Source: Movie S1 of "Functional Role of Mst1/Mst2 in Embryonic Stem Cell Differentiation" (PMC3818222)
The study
The authors derive mouse embryonic stem (ES) cells lacking both Mst1 and Mst2, two kinases of the Hippo pathway, and compare them with wild-type ES cells in self-renewal, growth and differentiation into different lineages, including the cardiac lineage.

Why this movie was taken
It is the wild-type control of a cardiac differentiation test; a companion movie shows the double-knockout cells. ES cells were grown as floating aggregates (embryoid bodies, EBs) without 2i and LIF, and day 6 EBs were plated on dishes treated with human fibronectin. The text cites the movie when describing day 3 of this culture, but the caption gives no day. Single panel, transmitted light (the matching still figure is phase contrast), no fluorescent marker; colour carries no label information. No clock, frame interval or scale bar is given. The file has 114 frames, about half of them repeats. The frames carry no labels, so individual structures are not identified.

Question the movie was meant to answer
How do wild-type EBs and the cells around them behave under cardiac differentiation conditions, and does anything change over time, where and in what pattern?

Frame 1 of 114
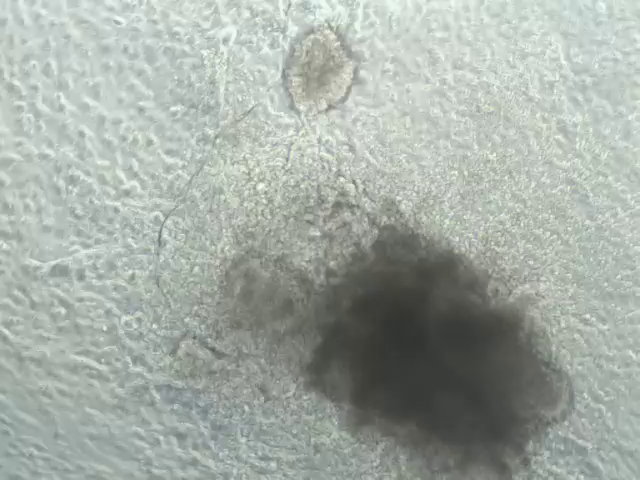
An embryoid body (EB) plated on fibronectin has attached and spread into a multilayered outgrowth. Its core is still many cells thick and blocks most of the light, while the cells around it form a dense, granular sheet that thins into flatter, more separate cells farther out. Integrins probably anchor this spreading by binding the fibronectin. A smaller, compact, smooth-edged aggregate sits beyond the thickest outgrowth, apparently joined to it by fine strands that could be cell processes or stretched cells and matrix. A long curved line partly borders the outgrowth, perhaps a fold or sheet edge.

Without 2i and LIF, ES cells leave pluripotency, and in other EB cultures some pass through mesoderm to become cardiomyocytes. Those cells can fire spontaneous action potentials; calcium entry triggers release from the sarcoplasmic reticulum, actomyosin shortens, and gap junctions spread the excitation so that a patch beats together. Mst1/Mst2 normally activate Lats kinases, which restrain YAP, so the wild-type culture sets the baseline for asking whether losing them impairs this differentiation.

One still frame shows attachment and outgrowth, but neither cell identity nor contraction. Rhythmic, locally coordinated displacement that returns to its starting position would be the functional evidence for cardiomyocytes.

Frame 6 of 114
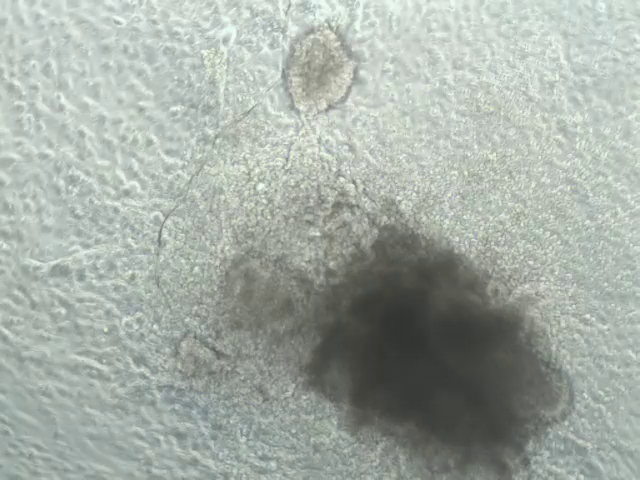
The outgrowth on the EB's far flank contracts, the first sign of contraction here. A small raised lump at the edge of the outgrowth shifts toward the core, while the sheet between lump and core shifts the opposite way to meet it, so tissue is shortening between them. The core's visible edges, the strands and the compact aggregate do not move, and the flat outer cells and the curved line stay put. This rules out a stage shift or a general focus change.

The lump and the sheet were at rest in the first frame and are displaced in the current one, so this is a quick local pull and not slow crawling. A plausible cause is calcium-triggered actomyosin shortening in a group of cells beneath the lump, as in cardiomyocytes, though one pull does not identify them. The stillness of the strands and aggregate gives a resting position for that side of the EB. The tissue has not yet returned, so recoil and repetition are still needed. With repeated frames and no known frame interval, the speed cannot be given.

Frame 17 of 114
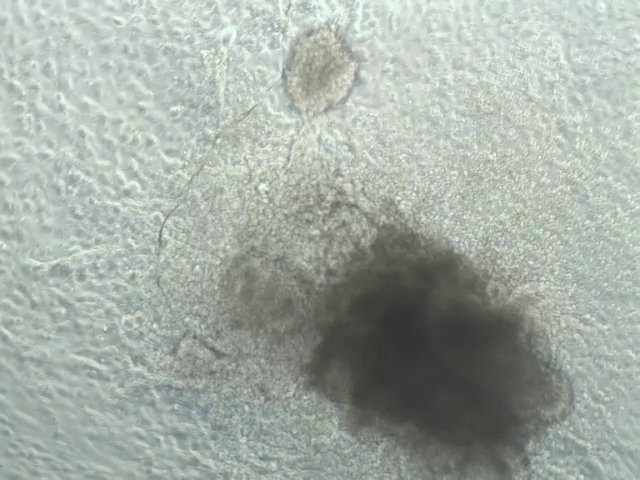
The tissue between the EB core and the compact aggregate now contracts, as the far flank relaxes. The flank lets go in two steps: around frame 12 the lump is about halfway back while the tissue near the bridge has only begun to stir, and by the current frame the lump is almost at rest. The strands below the aggregate have meanwhile opened into a broader fan, both sides of the granular mound below them have drawn toward its middle, and the aggregate has shifted slightly toward the core. A stretch of the core's opposite edge also moves a little. The flat outer cells do not move, which argues against a stage shift.

Two places on the same EB have therefore contracted one after the other. Calcium-triggered shortening in two groups of cells is plausible, perhaps excited in sequence or perhaps firing independently; in other mouse EBs several contracting cardiac foci are commonly counted (PMC6311720). The convergence on the mound suggests its cells pull and the aggregate is dragged through the strands. The flank has completed a reversible cycle, while the mound has not yet recoiled.

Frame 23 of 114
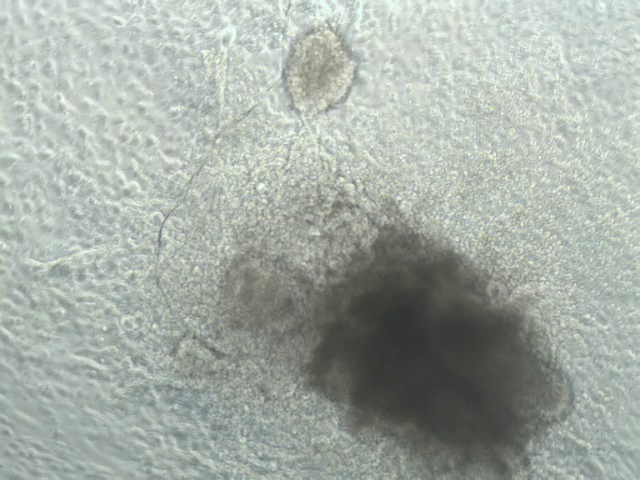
The tissue bridge between the EB and the compact aggregate now relaxes, supplying the recoil that the candidate beat lacked. The pulled shape is still there just after the previous frame. By the current frame the fan of strands has drawn back into a narrow, crossing neck, the aggregate looks slimmer, and the ridge beside the core has shifted back, close to the arrangement seen before the twitch. The curved line and the flat outer cells again stay in place, so the tissue deforms locally.

A pull and a return fit one contraction cycle better than crawling or growth, which would not be expected to reverse so quickly. If these are cardiomyocytes, calcium is probably being pumped back into the sarcoplasmic reticulum, crossbridges detach, and stretched cells and matrix spring back. The grain sharpens over the bridge, perhaps as tissue settles back into focus, though compression may contribute. One cycle does not establish rhythm, and the force-generating cells remain unidentified.

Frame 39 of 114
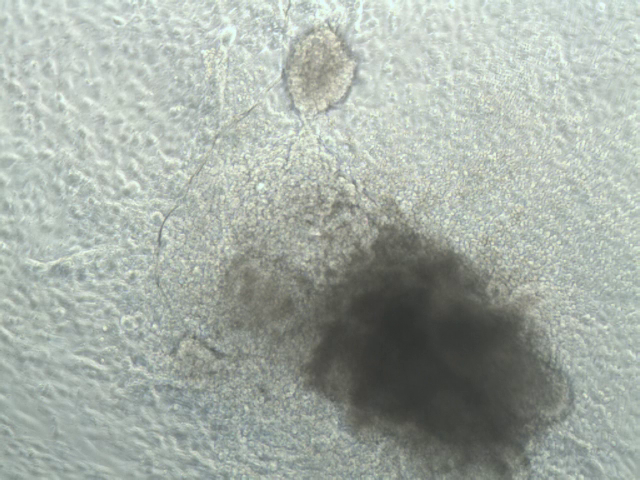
The tissue bridge stays relaxed after its recoil. The strands keep their narrow, crossing neck below the compact aggregate, and the aggregate's outline and the ridge beside the core hold their positions, with no second pull evident. The slight softening of grain comes without displacement, so it need not mean renewed tension.

That the bridge settles at its earlier resting shape, without creeping onward, strengthens the reading of the previous movement as an elastic, reversible twitch. If cardiomyocytes drove it, they are probably now between action potentials, with cytosolic calcium low and few crossbridges attached, while pacemaker-like cells may be slowly depolarising toward threshold. Immature cardiomyocytes in other EB cultures often beat slowly or irregularly, so such a pause would not be unusual. A single non-rhythmic pull by other contractile cells remains possible, and a very brief twitch early in this interval could have been missed. Only another pull in the same place would begin to show rhythm.

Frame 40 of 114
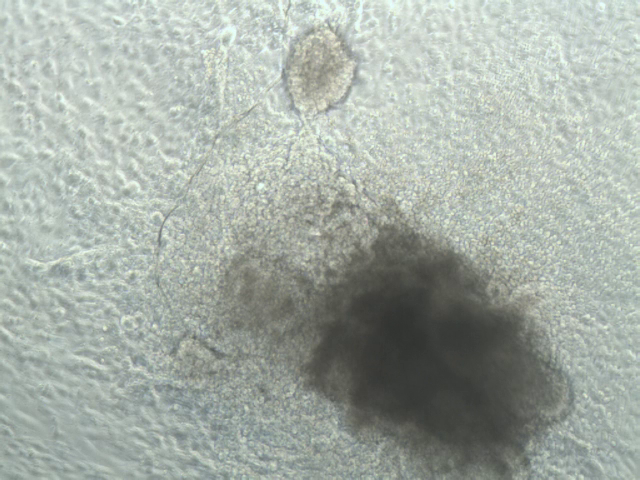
The EB, the tissue bridge and the compact aggregate remain at rest. The strands keep their narrow neck, and the flat outer cells and the curved line beside the outgrowth hold their places. The slightly crisper grain among the outer cells comes without any displacement, so it is probably a compression refresh and does not show those cells contracting or moving.

This single step adds almost nothing to the length of the pause, since about half the frames are repeats. It does fit the earlier picture of tissue held at a stable resting length, probably by adhesion to the fibronectin and by cell-cell junctions, with no new pull yet. Whether the earlier twitch belongs to a rhythm is still open.

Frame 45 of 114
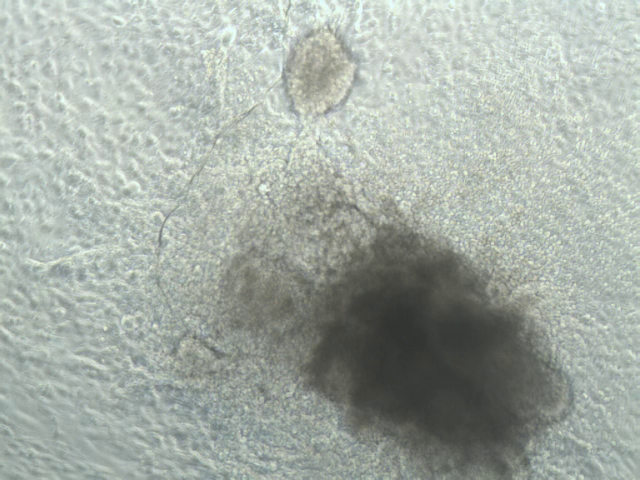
The tissue between the compact aggregate and the EB core pulls again, in the same place as before, so the earlier twitch was not a one-off. The bridge is still at rest just after the previous frame. By the current frame the neck of strands has broadened and lost its crossing shape, the granular mound between strands and core has darkened as if bunching up, and a crease has sharpened along its border with the core. The curved line shifts only slightly and the flat outer cells hold still, so this is local deformation, though some blur may come from tissue rising out of focus.

Both sides of the mound converge on its upper part, just below the strands, and the whole aggregate moves toward it. The shortening cells therefore probably lie in the mound and drag the aggregate passively; the rounder, darker lobe nearer the far flank hardly moves. The flank lump did not contract before this pull, as it had before the first. Repeated fast twitches favour cardiomyocytes, probably with calcium now driving crossbridge cycling across a gap-junction-coupled patch. Two pulls give only one interval, so regularity is untested, and this one has yet to recoil.

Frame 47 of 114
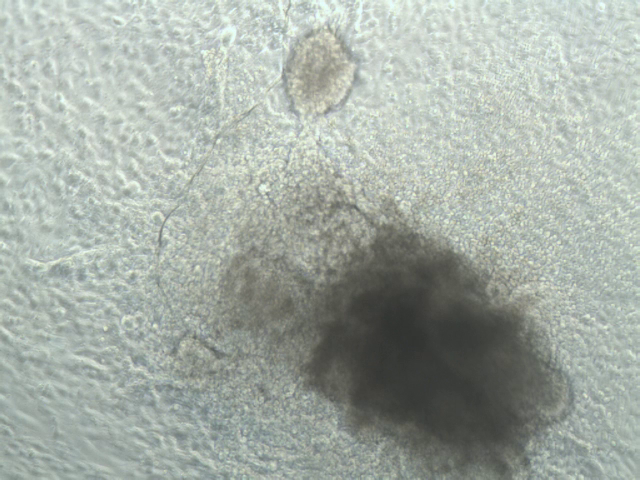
The mound beside the EB core and the tissue bridge stay in their pulled shape. The neck of strands remains broad, the crease along the core's border stays sharp, and neither the compact aggregate nor the bright speck on the mound's flank has moved back. The slightly crisper grain in the outer sheet comes without displacement and does not indicate contraction there.

This adds no new moment in the beat. The tissue's image is renewed only about every five or six file frames, and the current frame repeats the one that first showed the pull. It cannot tell whether the contraction was peaking, deepening or already fading. If cardiomyocytes drive the pull, cytosolic calcium is probably high enough to keep crossbridges working against neighbouring cells and matrix. Return to the resting shape is still needed to complete a second cycle.

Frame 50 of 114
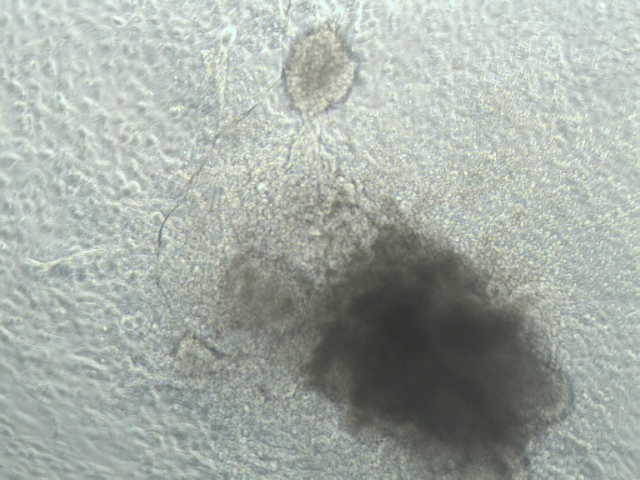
The mound beside the EB core relaxes, so the second pull, like the first, is reversible, but the recoil is not complete. The bunched mound lightens and spreads, the sharp crease along its border with the core breaks up, and the bright speck on its flank moves back most of the way. The compact aggregate is almost back in place. The strands behave differently: they have moved back past their resting position, toward the aggregate, so the tissue now converges on the neck where they join it.

The strands may be swinging past rest as stored tension is released, or cells at the neck may be shortening after the mound has let go. A stretch of the core's opposite edge also shifts slightly, as it did late in the first cycle, so the contraction may reach tissue on the core's far side. The curved line and outer cells stay put.

Two nearly complete pull-and-return cycles in the same tissue favour beating cardiomyocytes over crawling or a single non-muscle contraction. As calcium is probably pumped back into the sarcoplasmic reticulum, crossbridges detach and stretched matrix and neighbours restore the shape. Regular rhythm still needs a third pull.

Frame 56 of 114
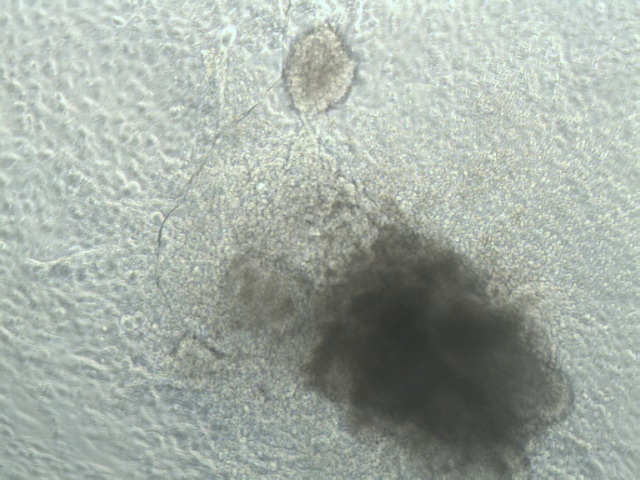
The tissue bridge finishes its recoil from the second twitch. The strands, still displaced toward the compact aggregate at first, settle into a tighter, clearly crossing neck. The mound lightens a little more, the bright speck on its flank covers the last part of its way back, and the shifted stretch of the core's opposite edge returns to place. The curved line and the flat outer cells stay put.

Relaxation therefore has a late phase, with most of the mound settled before the strands and the core's far edge. Cells near the neck could be the last to shorten and relax, or stretched cells and matrix could be springing back with a viscous delay. A small focus change could exaggerate the narrowing, and repeated frames prevent timing it. The tissue is again at its resting shape, with no third pull yet.

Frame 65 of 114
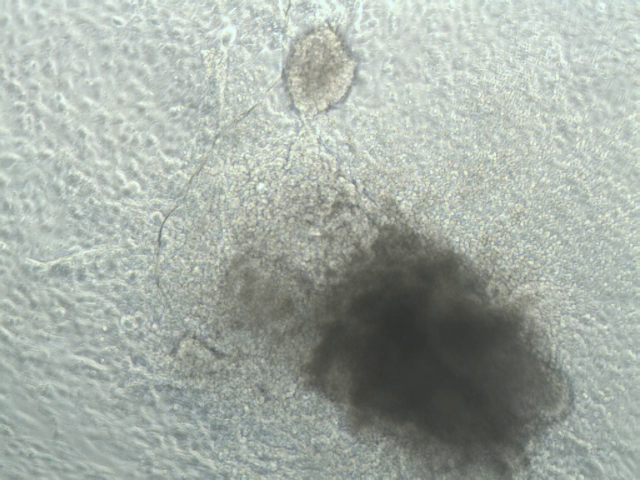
The tissue bridge and the mound beside the EB core stay at rest, with no third pull over this interval. The strands keep their crossing neck below the compact aggregate, and the aggregate's outline, the bright speck on the mound's flank and the curved line all hold their places. The late narrowing of the neck has therefore stopped rather than creeping onward, which supports a return to a stable resting length after the second twitch.

If cardiomyocytes drive the twitches, they are probably between action potentials again, with cytosolic calcium low and pacemaker-like cells perhaps drifting toward threshold. The pause does not yet count against a rhythm: the first two pulls began roughly 25 to 40 frames apart, so a regular beat would bring the next one only about now or within the next 20 frames. Repeated frames make that estimate loose, and a much longer silence would point to irregular beating.

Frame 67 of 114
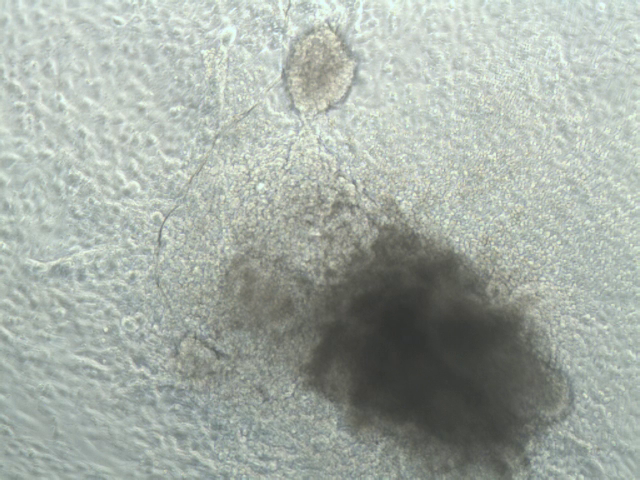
The far flank of the EB contracts again, while the mound and the bridge to the compact aggregate stay at rest. The small raised lump shifts toward the core and the sheet between them moves the opposite way to meet it, as at the start of the movie and by almost the same amount. The crease beside the lump steepens as the tissue bunches. The strands, the bright speck and the curved line hold their places.

This displacement is comparable to that of the mound's sides in the previous pull, so it is not flicker. The EB therefore has a second contractile region, probably another patch of cardiomyocytes that can shorten without moving the mound. The flank pulled before the mound's first contraction but was quiet before its second. Its pull now comes at about the time the mound's next beat could be due. Excitation might pass from flank to mound, or the two might have separate pacemakers; a mound pull soon after this one would fit a link.

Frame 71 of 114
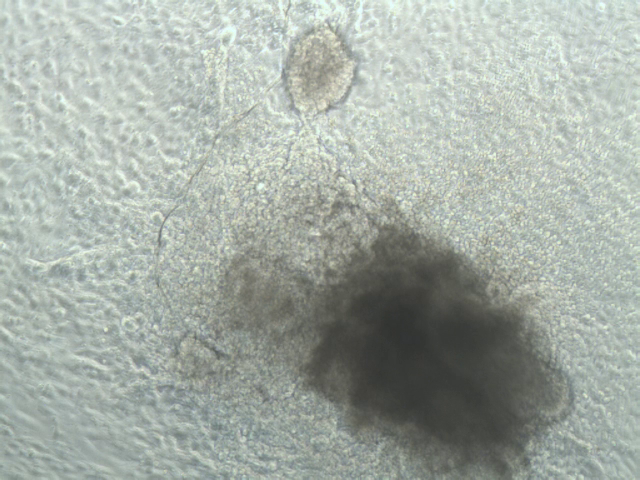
The far flank stays contracted, with the lump still drawn toward the core and the sheet facing it drawn the other way. The strands keep their narrow, crossing neck below the compact aggregate, and the mound's edge and the curved line hold their places.

The current frame shows no new moment of the beat, because the tissue's image is renewed only about every five or six file frames. It therefore measures neither how long the flank holds its tension nor how long the mound waits. If cardiomyocytes drive both regions, the flank's cells probably have high cytosolic calcium at this moment while the mound's cells are still between action potentials. The mound's silence does not yet argue against a regular beat.

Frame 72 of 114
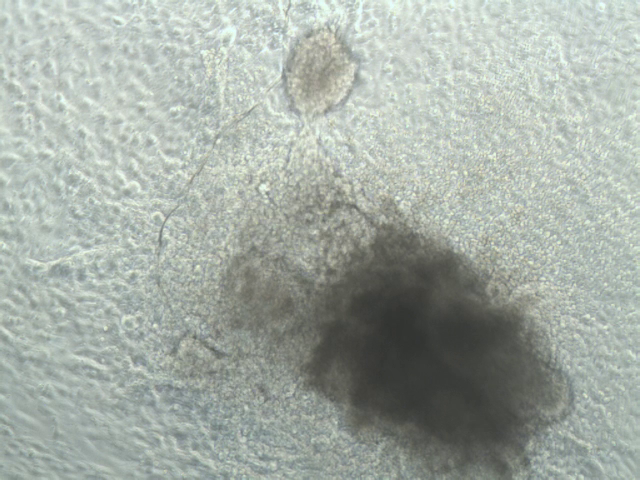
The mound and tissue bridge make a third pull, in the same place and pattern as the earlier ones, as the far flank relaxes. The strands lose their crossing neck and broaden into a fan, the tissue below them darkens as if bunching, and a sharp arched crease forms along the core's border. The bright speck shifts toward the mound's middle and the aggregate moves toward the core, while the flat outer cells stay put. On the flank the lump and the sheet facing it spring back almost to rest.

The order repeats that of the first beat: flank first, then mound as the flank lets go. That fits excitation passing between two patches, or two pacemakers that happen to fall in step, and the movie cannot separate these. The flank gave no such pull before the second beat, so the mound does not need it each time.

The third pull falls within the expected window, roughly 22 to 33 file frames after the second. This supports a repeating beat, probably from pacemaker-like cells reaching threshold and calcium entry triggering shortening through a gap-junction-coupled patch. Because a fresh image comes only every five or six file frames, the speed of onset is not resolved.

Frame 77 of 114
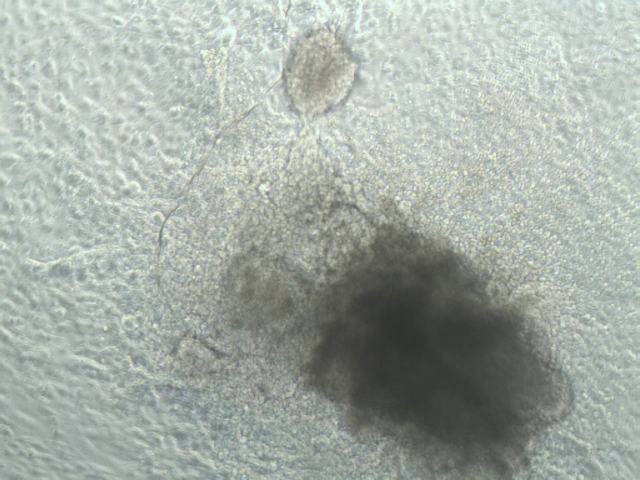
The mound beside the EB core and the tissue bridge remain in the shape of the third pull. The neck of strands stays broad, the arched crease along the core's border stays sharp, and the bright speck and the compact aggregate remain where the pull brought them. The far flank stays relaxed.

The lack of change carries little physiology. The frames since the pull show essentially one moment of the beat, repeated until the image is next renewed, so they do not show a plateau of tension or how abruptly it rose. If cardiomyocytes drive the pull, calcium is probably still high enough in this moment to keep crossbridges working against stretched neighbours and matrix. Recoil is still needed to complete a third cycle.

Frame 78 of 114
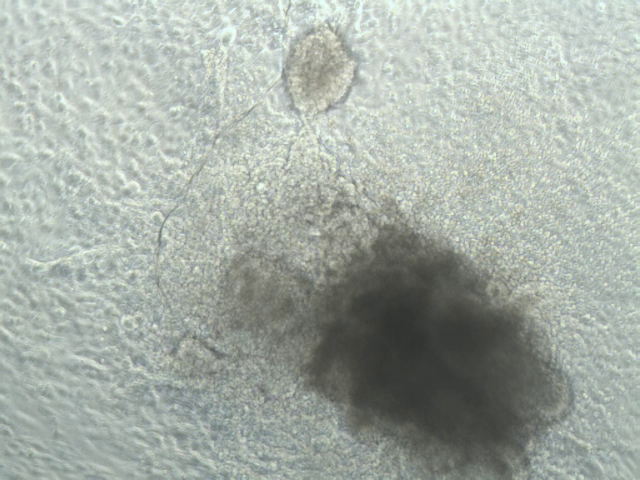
The mound beside the EB core relaxes and the tissue bridge recoils, essentially completing a third contraction cycle. The broad fan of strands draws back into a narrow, crossing neck, the bunched tissue below it lightens, and the arched crease along the core's border breaks up. The bright speck moves outward again and the compact aggregate shifts away from the core, while the curved line returns to place. The core's opposite edge is very slightly displaced, a faint trace of the movement that accompanied the end of the two earlier beats.

The pull is seen in a single renewed image, so the patch was shortened for less than about eleven file frames, well under half of the interval between the last two onsets, and it rests for most of each cycle. Whether its cells relax together or in sequence cannot be read from so sparse a sampling. In cardiomyocytes the shared action potential ends, calcium is pumped back into the sarcoplasmic reticulum and crossbridges detach, letting stretched matrix and neighbours spring back. Three reversible pulls in one place strongly favour beating cardiomyocytes.

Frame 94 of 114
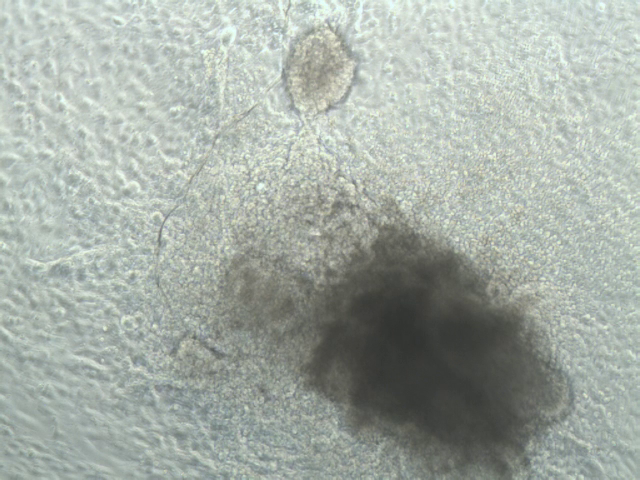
The mound beside the EB core and the tissue bridge stay relaxed after the third contraction, with no fourth pull visible. The strands keep their narrow, crossing neck, and the bright speck on the mound's flank, the compact aggregate, the far flank and the curved line hold their places. The slightly clearer grain on the mound comes without displacement, so it does not show tension.

The neck does not tighten further, so the third recoil was already essentially complete when first seen. The late closing seen after the second twitch may have happened here too, between the sparse images, so this is not evidence of a different relaxation.

The tissue returns to the same resting shape after each cycle, so repeated pulling leaves no obvious lasting deformation. If these are cardiomyocytes, they are probably in diastole, with calcium low and pacemaker-like cells drifting toward threshold. At the last interval a fourth pull would be due within roughly the next 10 file frames, which would test the rhythm.

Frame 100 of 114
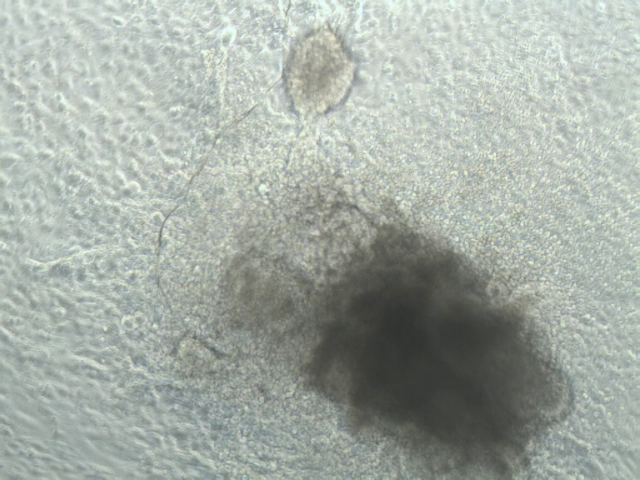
The mound and tissue bridge contract a fourth time, close to when the previous interval predicted, which strengthens the case for a repeating beat. The tissue is still relaxed just after the previous frame. By the current one the crossing neck of strands has opened into a soft fan, the mound's upper part has darkened as if bunching, and the arched crease has returned along the core's border. Both sides of the mound draw toward its upper part and the compact aggregate moves toward the core. The curved line shifts only slightly.

The far flank gives no pull before this beat. It contracted before the first and third mound beats but not before the second and fourth, so it may be excited on alternate cycles, as in a two-to-one block between patches, or run on a slower pacemaker of its own. Two flank pulls are too few to decide.

This onset follows the third by about 22 to 33 file frames, the same range as the interval before it, since sparse image renewal limits the precision. Such recurrence suggests pacemaker-like cells reaching threshold and exciting one coupled patch, as in cardiomyocytes. The movie cannot identify the cells, and this pull has not yet recoiled.

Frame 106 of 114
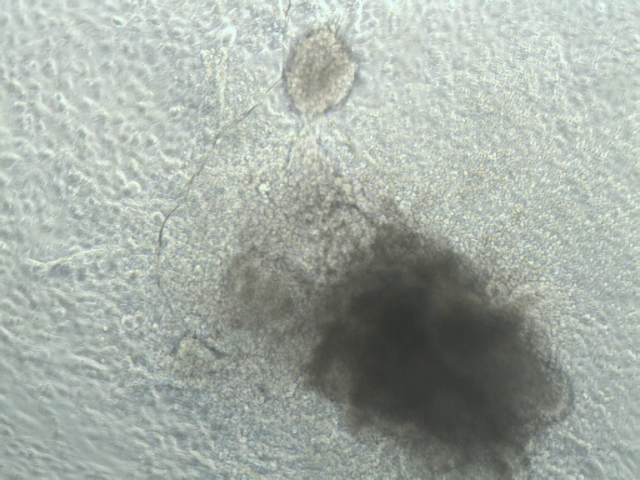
The mound deepens its fourth pull; it has not begun to relax. The contracted shape is at first unchanged. By the current frame both sides of the mound have drawn farther toward its middle, its upper part stays dark, and the crease along its border with the core persists. The compact aggregate remains pulled toward the core. The neck of strands is the exception, slipping partway back toward the aggregate and looking narrower and better defined.

The shape now closely matches the third pull, so that beat was probably caught at this later stage while the previous frame caught the start of this one. The upper end, with its strands and aggregate, moves early, and shortening of the mound's sides and lower part comes to its full extent afterwards. This could be excitation spreading through the patch, or slack being taken up in softer tissue before the sides move. The strands' partial return may mean that cells near the neck are shortening late or that the load is being redistributed, and a focus change may contribute to their sharper look. If cardiomyocytes drive the beat, calcium is probably still high in much of the mound. The fourth cycle is not yet complete.

